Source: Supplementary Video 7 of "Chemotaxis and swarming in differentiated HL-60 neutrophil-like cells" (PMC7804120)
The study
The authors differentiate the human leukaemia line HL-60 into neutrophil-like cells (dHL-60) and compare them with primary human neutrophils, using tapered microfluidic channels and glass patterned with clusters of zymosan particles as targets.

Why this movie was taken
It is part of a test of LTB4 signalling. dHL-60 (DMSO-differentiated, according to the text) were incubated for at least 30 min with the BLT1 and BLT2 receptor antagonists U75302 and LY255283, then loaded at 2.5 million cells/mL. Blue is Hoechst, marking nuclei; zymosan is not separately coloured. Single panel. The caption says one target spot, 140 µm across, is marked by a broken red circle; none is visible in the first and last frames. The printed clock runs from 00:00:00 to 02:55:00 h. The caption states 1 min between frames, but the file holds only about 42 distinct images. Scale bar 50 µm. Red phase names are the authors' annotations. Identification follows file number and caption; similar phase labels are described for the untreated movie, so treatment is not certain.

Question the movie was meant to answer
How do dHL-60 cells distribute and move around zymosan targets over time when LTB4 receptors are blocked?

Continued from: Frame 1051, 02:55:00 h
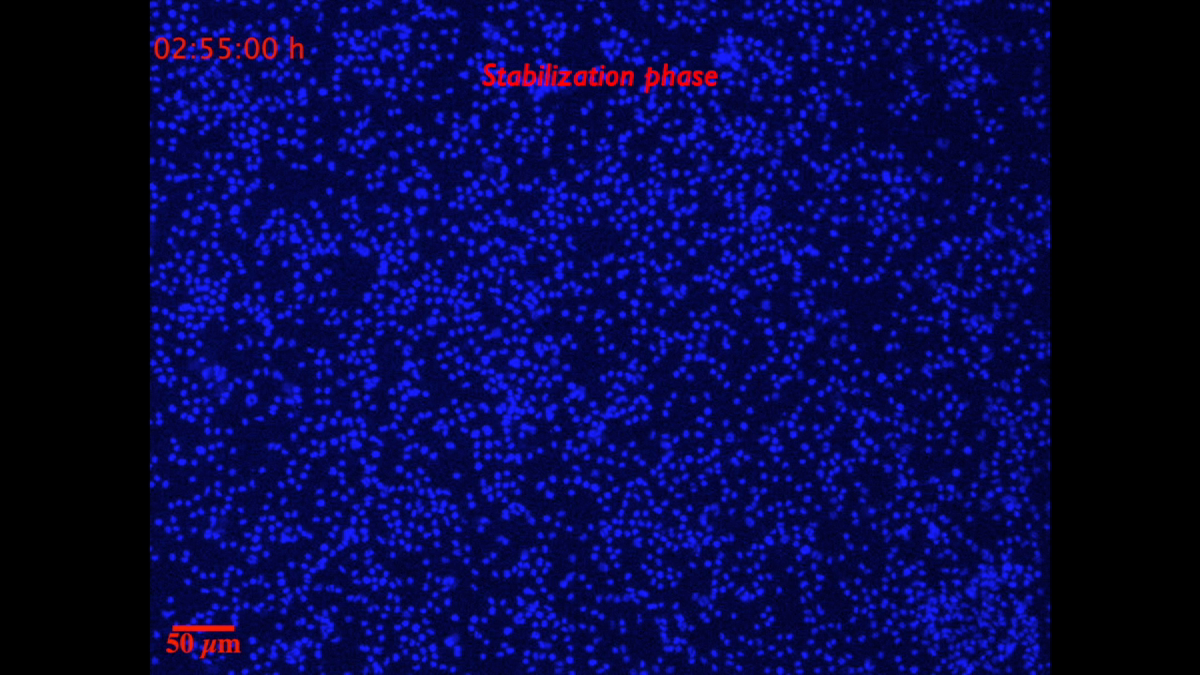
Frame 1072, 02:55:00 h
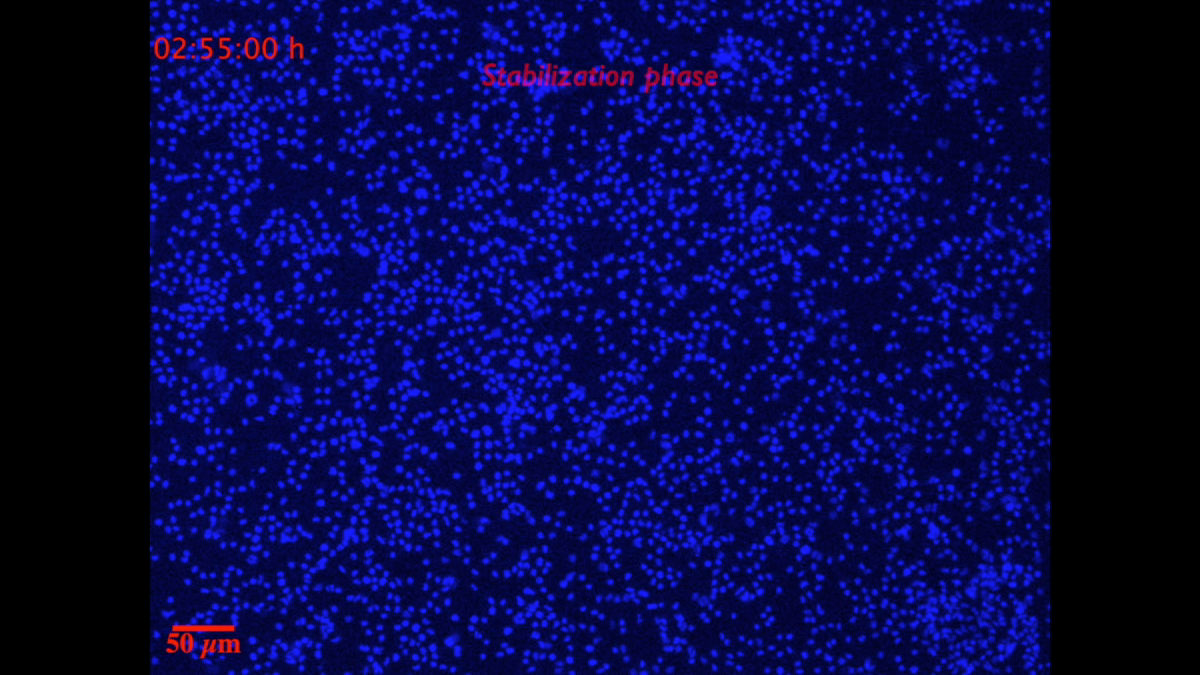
The dHL-60 cells show no new behaviour here: every Hoechst-marked nucleus keeps its place, including those in the corner cluster, and the clock stays at 02:55:00. This is the same moment held on screen while the "Stabilization phase" label fades, so the stillness does not mean that the cells have stopped crawling or that the cluster has become fixed. The end of the label is likewise no sign of a new phase, and whether the cluster later grows or disperses lies beyond the recording.

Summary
DHL-60 cells here probably find zymosan by chance contact and short-range attractants. In neutrophils, LTB4 relays the alarm through BLT1, and blocking BLT1 with U-75302 stops mouse neutrophils swarming on Candida (PMC9576560). This sample is captioned as antagonist-treated, though the movie itself does not show the treatment.

Hoechst-marked nuclei rose from about 1,400 at 5 min to 2,300 at 25 min across the whole field, then to about 2,400–2,500 from 40 min, far too fast for division. Sedimentation best explains this. Nuclei kept brightening to the end, which points to continuing dye uptake.

The target was sparser than its surroundings until 20 min, about average from 25 to 40, and modestly crowded by 45–50. Between 55 and 70 min it grew into a patch roughly 100 µm across by the printed bar. It then kept that footprint to 175 min at about 1.3–1.7 times the nuclear density elsewhere, while its dense foci formed, shifted and faded. Its cells were probably held reversibly, with gains and losses near balance.

Elsewhere, most cells changed neighbours within 5 min without a displacement common to the field. A mid-field site held clumps from about 75 to 140 min, and an upper-edge clump wandered but lasted from 145 to 175. Files and most other groups lasted only one or two intervals. No common convergence or clear depletion zone appeared.

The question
Largely, for distribution. The dHL-60 cells stay spread across the glass, and one corner target accumulates and retains some of them late and weakly. It is no brighter than its surroundings at 50 min and about 1.2–1.5 times as bright from 60 min. In the authors' untreated dHL-60 recording, targets reach about 1.7–2.6 times by 30 min and 2.5–3.6 times by 50, and then nearly fill with merged nuclei. The recording captioned as treated with MK-886, which blocks leukotriene synthesis, looks restrained like this one.

This supports the authors' view that LTB4 signalling enlarges dHL-60 swarms. It does not prove it: each condition is one recording, brightness is not cell number, and this patch runs out of view. Movement is only partly answered. Images 5 minutes apart show rearrangement, probably crawling, but not individual paths, speeds or bias toward zymosan. Distances are uncertain too, because the ring captioned as 140 µm measures 104 µm by the scale bar, so lengths may be a third too small.

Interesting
The corner cluster changes internally while its footprint holds (75–175 min). Capture may be reversible, with continuous exchange. I am confident of rearrangement, less of exchange with outside cells. Sparse labelling with a second dye, imaged every 20–30 s, would measure residence times.

Two small gatherings away from the target lasted long: the mid-field clumps for about an hour before dispersing, and the wandering upper-edge clump for about half an hour. Movement as a group suggests cell-cell adhesion more than anchoring, but I am unsure. Zymosan-free glass, β2-integrin blockade or CXCR1/2 inhibition would separate these causes; labelled zymosan would reveal stray particles.

Accumulation becomes obvious only after 55 min, although most cells have landed by 25 min and untreated targets already stand out by then. A slower, LTB4-independent signal such as CXCL8, or the time needed for chance contacts, could set this delay. My confidence is moderate, because cells landed and took up dye differently in the two recordings. Adding cells already adherent, and measuring CXCL8 over time with and without the antagonists, would test this.

